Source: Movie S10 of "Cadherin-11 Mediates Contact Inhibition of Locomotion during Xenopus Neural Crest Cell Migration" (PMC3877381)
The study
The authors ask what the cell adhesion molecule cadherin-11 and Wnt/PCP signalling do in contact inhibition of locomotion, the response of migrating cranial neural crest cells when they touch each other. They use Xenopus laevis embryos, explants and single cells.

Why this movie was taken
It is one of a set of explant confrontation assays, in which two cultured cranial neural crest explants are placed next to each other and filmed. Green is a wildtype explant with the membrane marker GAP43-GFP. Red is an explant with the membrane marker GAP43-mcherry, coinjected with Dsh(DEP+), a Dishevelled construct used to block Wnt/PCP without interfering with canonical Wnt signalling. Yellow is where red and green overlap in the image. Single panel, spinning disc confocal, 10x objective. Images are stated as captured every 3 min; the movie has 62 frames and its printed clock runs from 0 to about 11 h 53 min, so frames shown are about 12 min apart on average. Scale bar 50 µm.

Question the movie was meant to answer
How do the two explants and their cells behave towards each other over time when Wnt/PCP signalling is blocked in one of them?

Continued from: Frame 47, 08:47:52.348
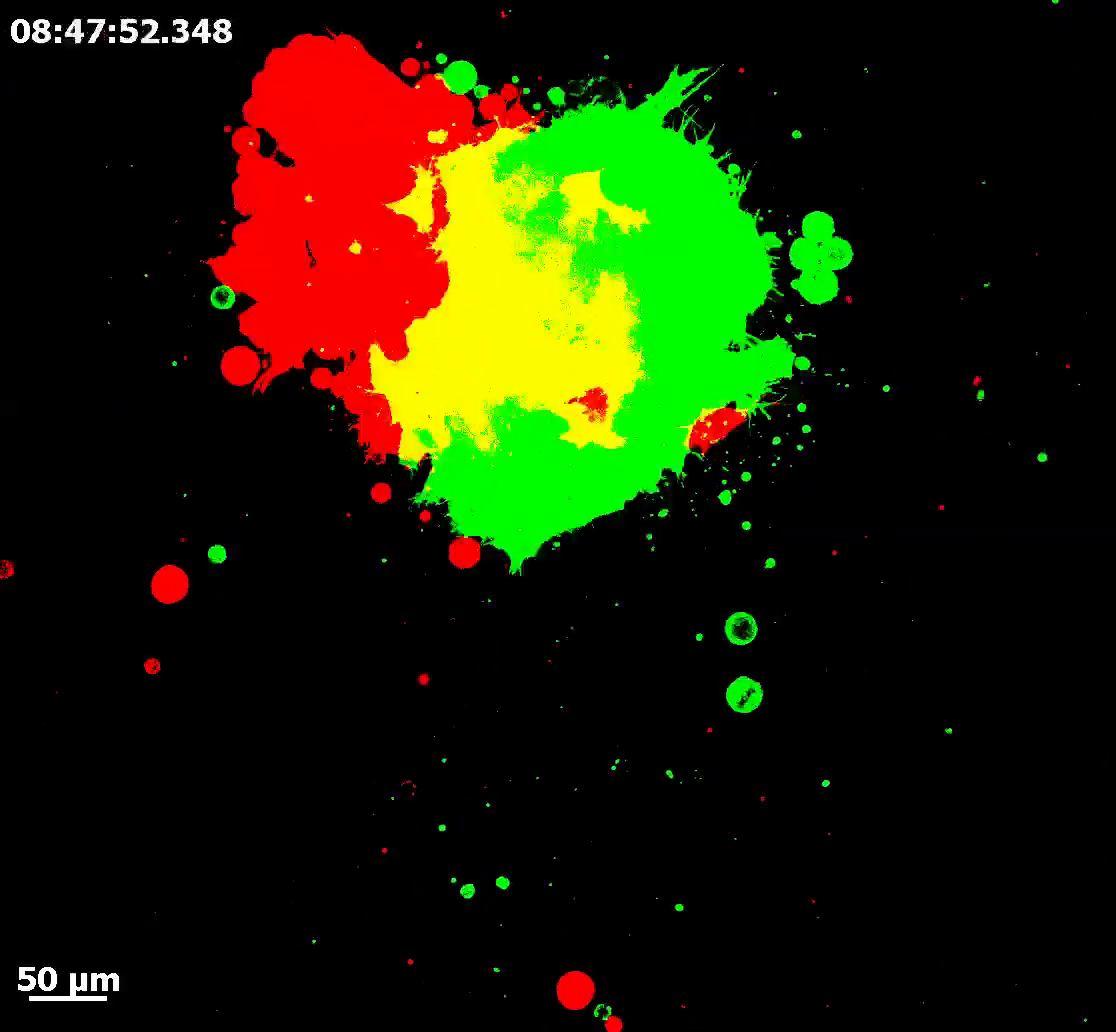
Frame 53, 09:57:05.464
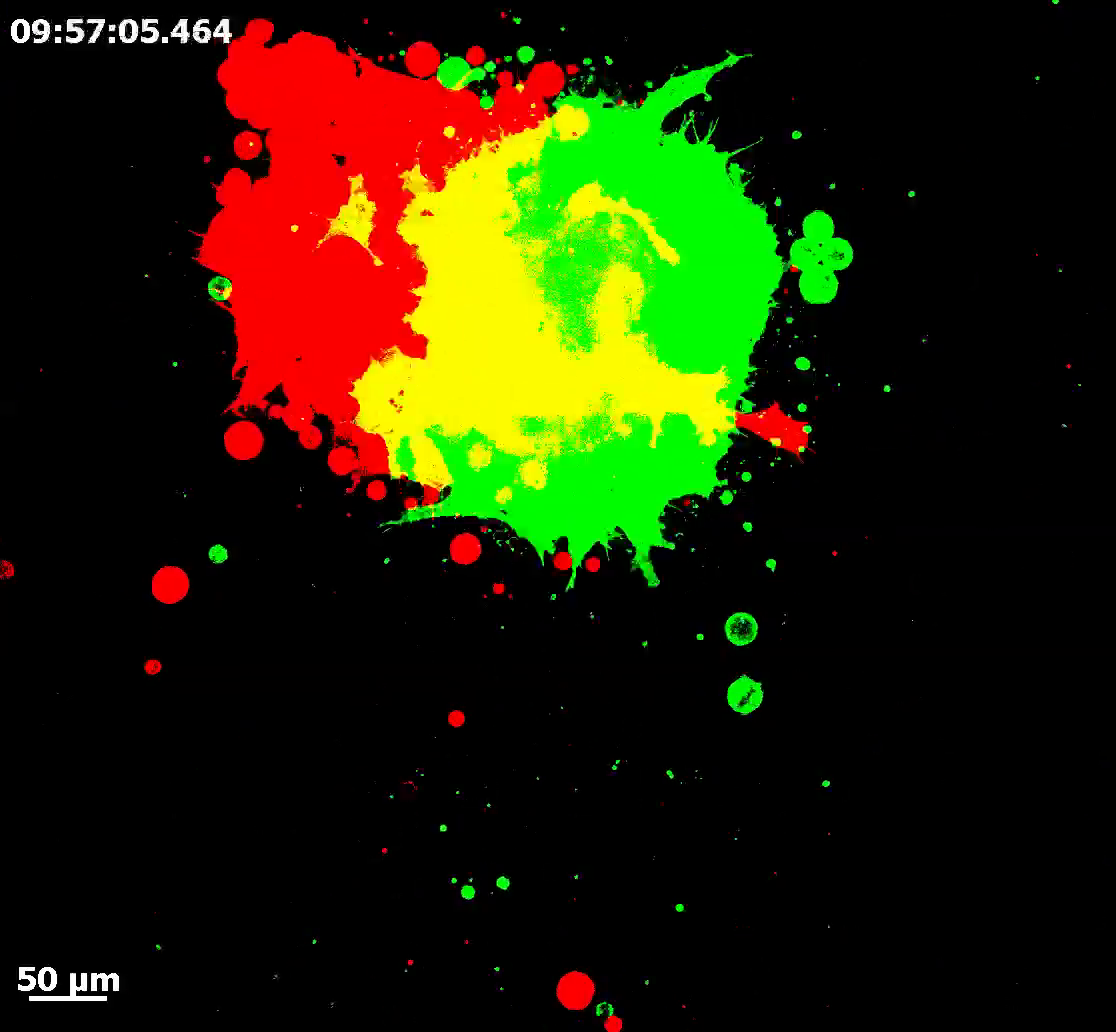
Cells from both explants are still penetrating the other, and one GFP-labelled body, probably a single wildtype cell, has now broken free inside Dsh(DEP+) territory. At about 9 h 10 min it was a curved arm whose spread, fringed end pointed toward the notch, and by 9 h 22 min that end had come back against the wildtype front. By 9 h 34 min its old link had parted and a new spread end had formed on the far side, deeper among the Dsh(DEP+) cells. It was free by about 9 h 45 min with a thin tail toward the front, its leading tip roughly 40 µm deeper than at the start. This looks like a crawling cell that reversed its polarity after meeting other wildtype cells, as contact inhibition between wildtype cells would predict, though one event cannot show the cause. The wildtype front then advanced beside it by about 15–20 µm at mid-contact, so its earlier withdrawal was not lasting repulsion.

In the other direction, an mCherry arm extended about 55 µm to near the wildtype's far edge, mostly after 9 h 10 min, and the mCherry-only pocket closed. The breakaway Dsh(DEP+) group, previously lingering at that edge, pushed outward after about 9 h 34 min as the arm approached. Dispersal into free space or residual repulsion could explain this. The inner mCherry island thinned into a strand. Round mCherry-labelled bodies around the mass have roughly doubled, so some Dsh(DEP+) cells are probably rounding up or being shed.

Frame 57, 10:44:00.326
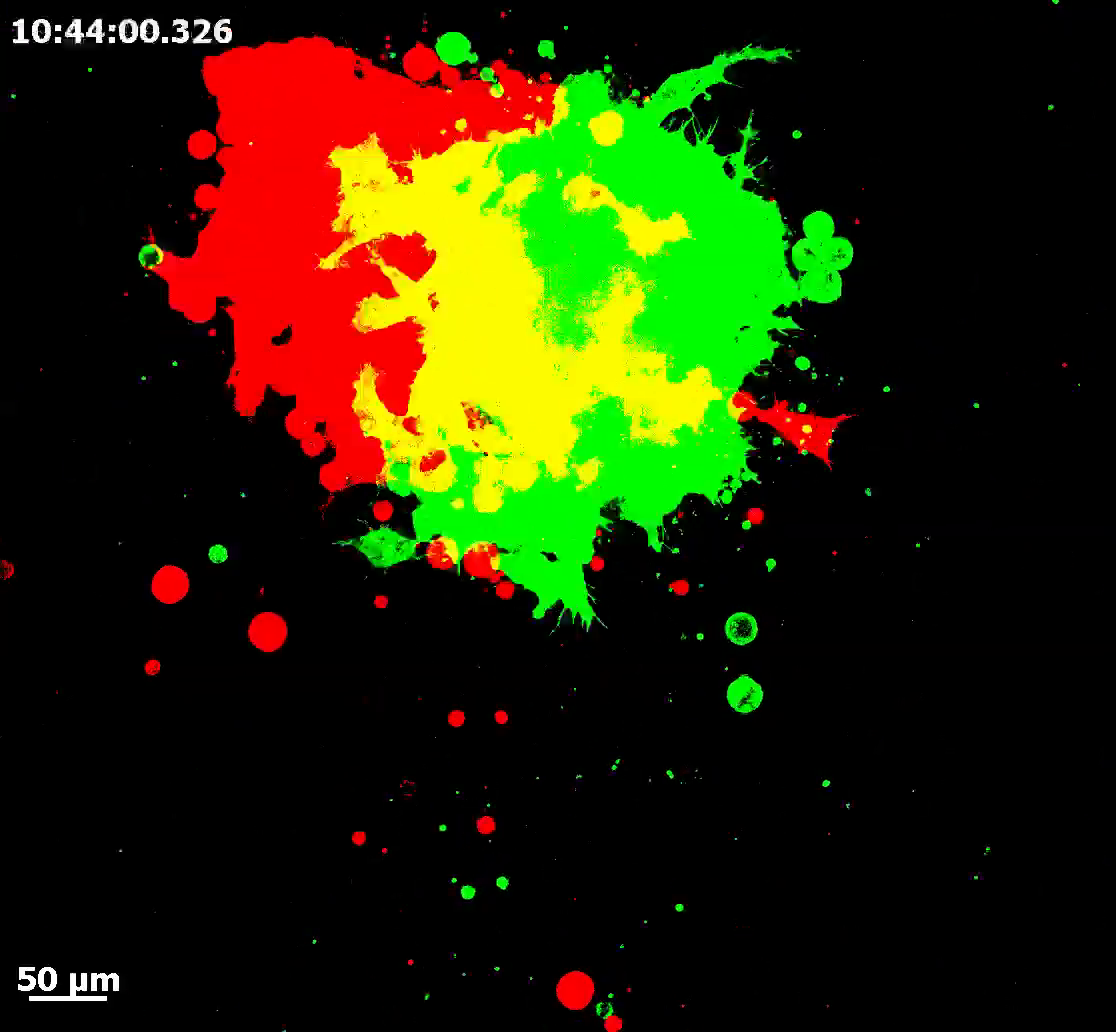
The wildtype front has caught up with the GFP-labelled body that broke free inside Dsh(DEP+) territory. A lobe advanced about 40 µm and joined it by 10 h 20 min while the body barely moved deeper, so its isolation was brief. At mid-contact, wildtype fingers then pushed roughly 40 µm farther, leaving mCherry-only pockets between them. At the notch end, however, a broad wildtype lobe thinned to a strand as another such pocket opened. This fits protrusion and local retraction among partners that do not stably repel one another, though sliding in depth could look similar.

Cells are also dispersing. The breakaway Dsh(DEP+) group moved about 25 µm outward and spread into a fan, separating from the wildtype edge, so it was not permanently held there. At the notch, a wildtype process became a flattened, nearly detached body, probably one emigrating cell. Another wildtype process extended about 45 µm into open space, then collapsed after 10 h 20 min without visible cell contact, so retraction alone does not demonstrate contact inhibition.

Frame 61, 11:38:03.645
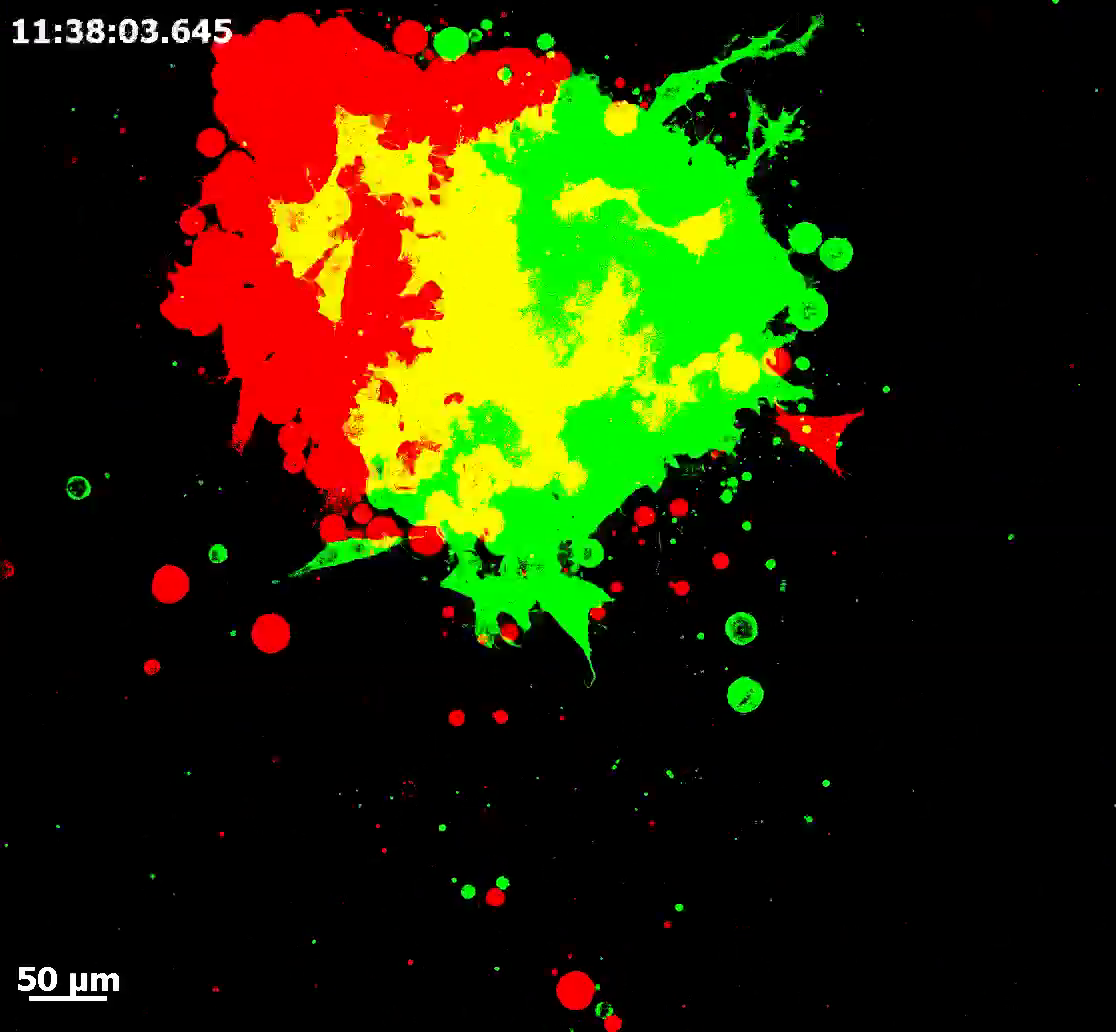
Wildtype cells are still crawling deeper into Dsh(DEP+) territory, while those at the free edges disperse into open space. In the upper half of the contact, a slender GFP-labelled finger reached about 25-30 µm farther by 10 h 57 min, then broadened. By the end it is a wide patch joined to the front only by a narrow neck, with mCherry-only territory opened behind it. A leading process followed by a body suggests active invasion by one or a few cells. The neighbouring fingers lower down withdrew between 10 h 57 min and 11 h 11 min, so part of the last advance was temporary. Local repulsion could explain that, but no cell-free gap opened.

At the notch, the emigrating wildtype cell stretched into a spindle, its tip about 30 µm farther out. Nearby, a wildtype lobe flattened, and after 11 h 24 min gaps opened at its base, so it may be starting to detach. The breakaway Dsh(DEP+) group moved only about 10 µm outward. Impaired PCP in one partner therefore does not stop dispersal, yet the explants remain broadly overlapped.

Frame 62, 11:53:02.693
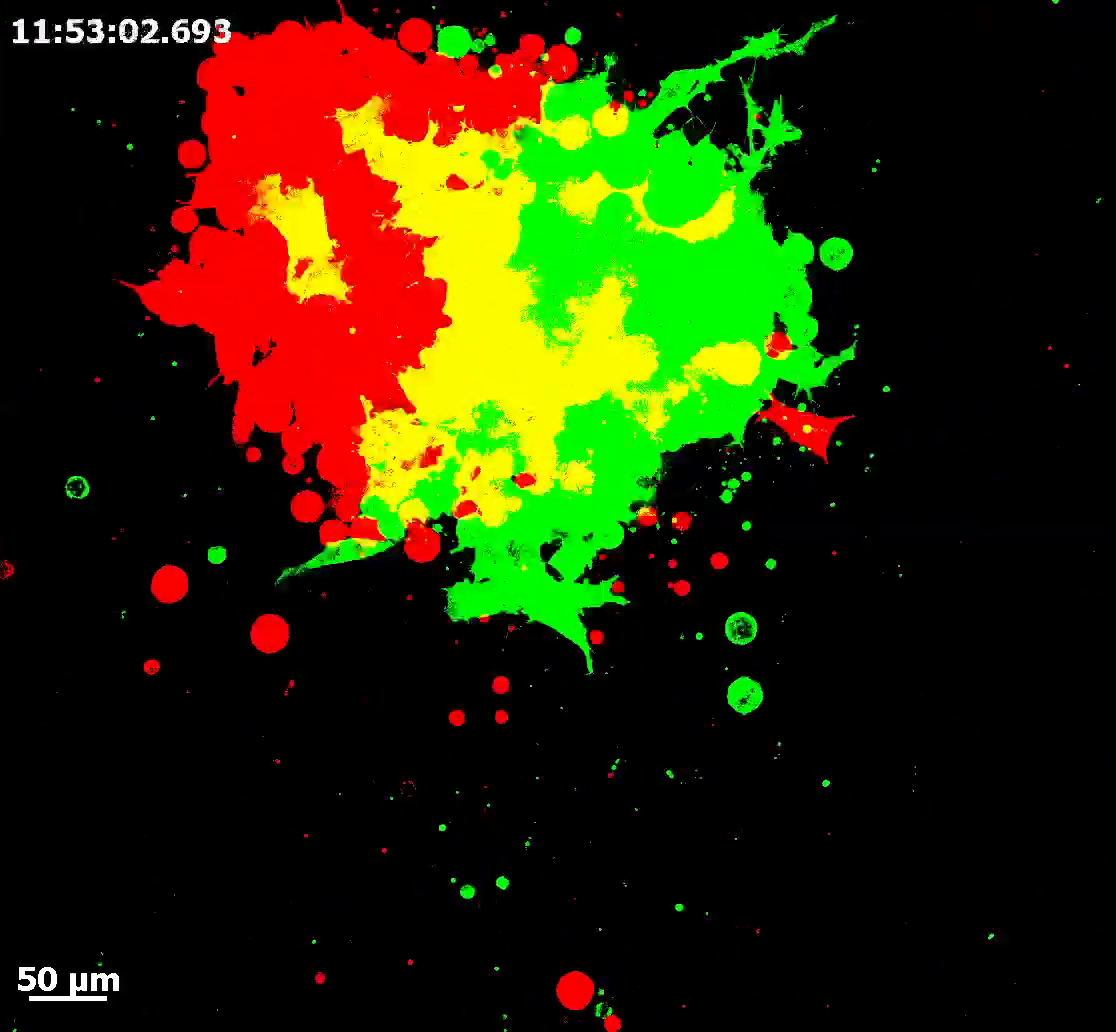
The mixing continues to the end: the wildtype patch in the upper Dsh(DEP+) territory has lost its narrow neck and now lies isolated, about 100 µm long. Its area, about 2,500 µm², is more than three times that of the single wildtype cell spreading at the notch, so it is probably a small group of invading cells that stayed together. Behind it, the wildtype front withdrew about 20–30 µm through the middle of the contact, yet mCherry membrane occupies the vacated area and no cell-free gap opens. Advance and retreat thus continue without separation, although local repulsion remains possible.

The Dsh(DEP+) cells still extend into free space, pushing a pointed process out by about 30 µm. A wildtype process extends similarly beside the breakaway group, which shifts back about 5–10 µm, so its escape has stalled. At the notch, the wildtype lobe's base has partly filled in but some gaps remain, so whether it is detaching stays open.

Overall, blocking PCP in one partner accompanies deep two-way mixing, as expected if contact inhibition is impaired. Continued attachment is not specific to this, because the wildtype pair in the same series also stayed joined for its 5 h; that pair ended with only about a tenth of the smaller explant shared, against about 45% here.

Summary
Migrating neural crest cells normally collapse protrusions on contact, repolarise and move away, a response that requires cadherin contact and Wnt/PCP signalling. Between whole explants it keeps the overlap small (PMC4552721, PMC8431534). Here wildtype cells met cells carrying Dsh(DEP+), which should block PCP. At 0 h the explants already shared an uneven band covering a fifth of the Dsh(DEP+) footprint; by about 5 h 20 min the shared zone covered about 45% of it and reached about 100 µm across. After that the share held at about 44–49%, and the zone's further growth, from about 18,000 to 33,000 µm², kept pace with outward spreading. After 5 h a compact Dsh(DEP+) group left the contact, and by 7 h 16 min it had emerged at the wildtype explant's far edge. Wildtype membrane advanced in irregular, partly reversible lobes. A GFP-labelled body reversed its polarity and separated inside Dsh(DEP+) territory by 9 h 45 min, then was rejoined; another isolated patch, probably a few cells, remained at 11 h 53 min. Wildtype free edges grew long processes from about 8 h 30 min. Protrusion and motility thus persisted while contact failed to keep the two populations apart. Active crawling probably drove much of the mixing, with possible help from pushing.

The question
The movie answers partly. The two territories came to overlap broadly in both directions, as the frames at 0, 4 h 23 min, 7 h 16 min, 10 h 44 min and 11 h 53 min show. The breakaway Dsh(DEP+) group and the isolated wildtype patch are the strongest evidence for cell mixing. Staying attached is not itself the effect: the wildtype pair of the same series also stays joined, but at about 5 h it shares only about 11% of the smaller explant, against about 42% here. This fits impaired contact inhibition even when only one partner lacks PCP. The comparison has limits: this pair began with more overlap than the wildtype pair, and by the same measure the dominant-negative RhoA movie reaches only about 10%, so single movies vary and repeats are needed. Local fronts did withdraw, so some repulsion may remain. The saturated, projected signal cannot distinguish interdigitation from cells passing over one another, and individual collisions are mostly unresolved.

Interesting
1. Wildtype edges grow long processes at 10 h 44 min and 11 h 53 min, while much of the Dsh(DEP+) edge carries rounded bodies. PCP loss might weaken stable spreading, though pointed processes show it is not abolished, and similar rounded edges appear on the mCherry explants of the cadherin-11 rescue and dominant-negative RhoA movies. Injection or culture could therefore be the cause. Confidence is low. Compare isolated explants of both types, with a marker swap and an actin reporter.

2. Separate round, mCherry-labelled bodies roughly triple, from about 6 at 0 h to about 20 after 10 h 44 min, mostly after 8 h 48 min, while round GFP-labelled ones rise less. They could be dying, extruded or loosely attached Dsh(DEP+) cells. The increase is clear but also occurs in the dominant-negative RhoA movie, so it may not be specific to PCP loss. Track them with a live caspase reporter, and vary the Dsh(DEP+) dose.

3. At 11 h 53 min an mCherry-labelled crescent follows the rim of a rounded GFP-only region within the wildtype explant, where earlier frames show a straighter strand. Dsh(DEP+) cells may be skirting tightly cohesive wildtype cells, suggesting selective exclusion despite general mixing. Confidence is low because the crescent appears in the last frame only and depth is unknown. Unsaturated confocal stacks with nuclear labels and N-cadherin or cadherin-11 imaging would test it.

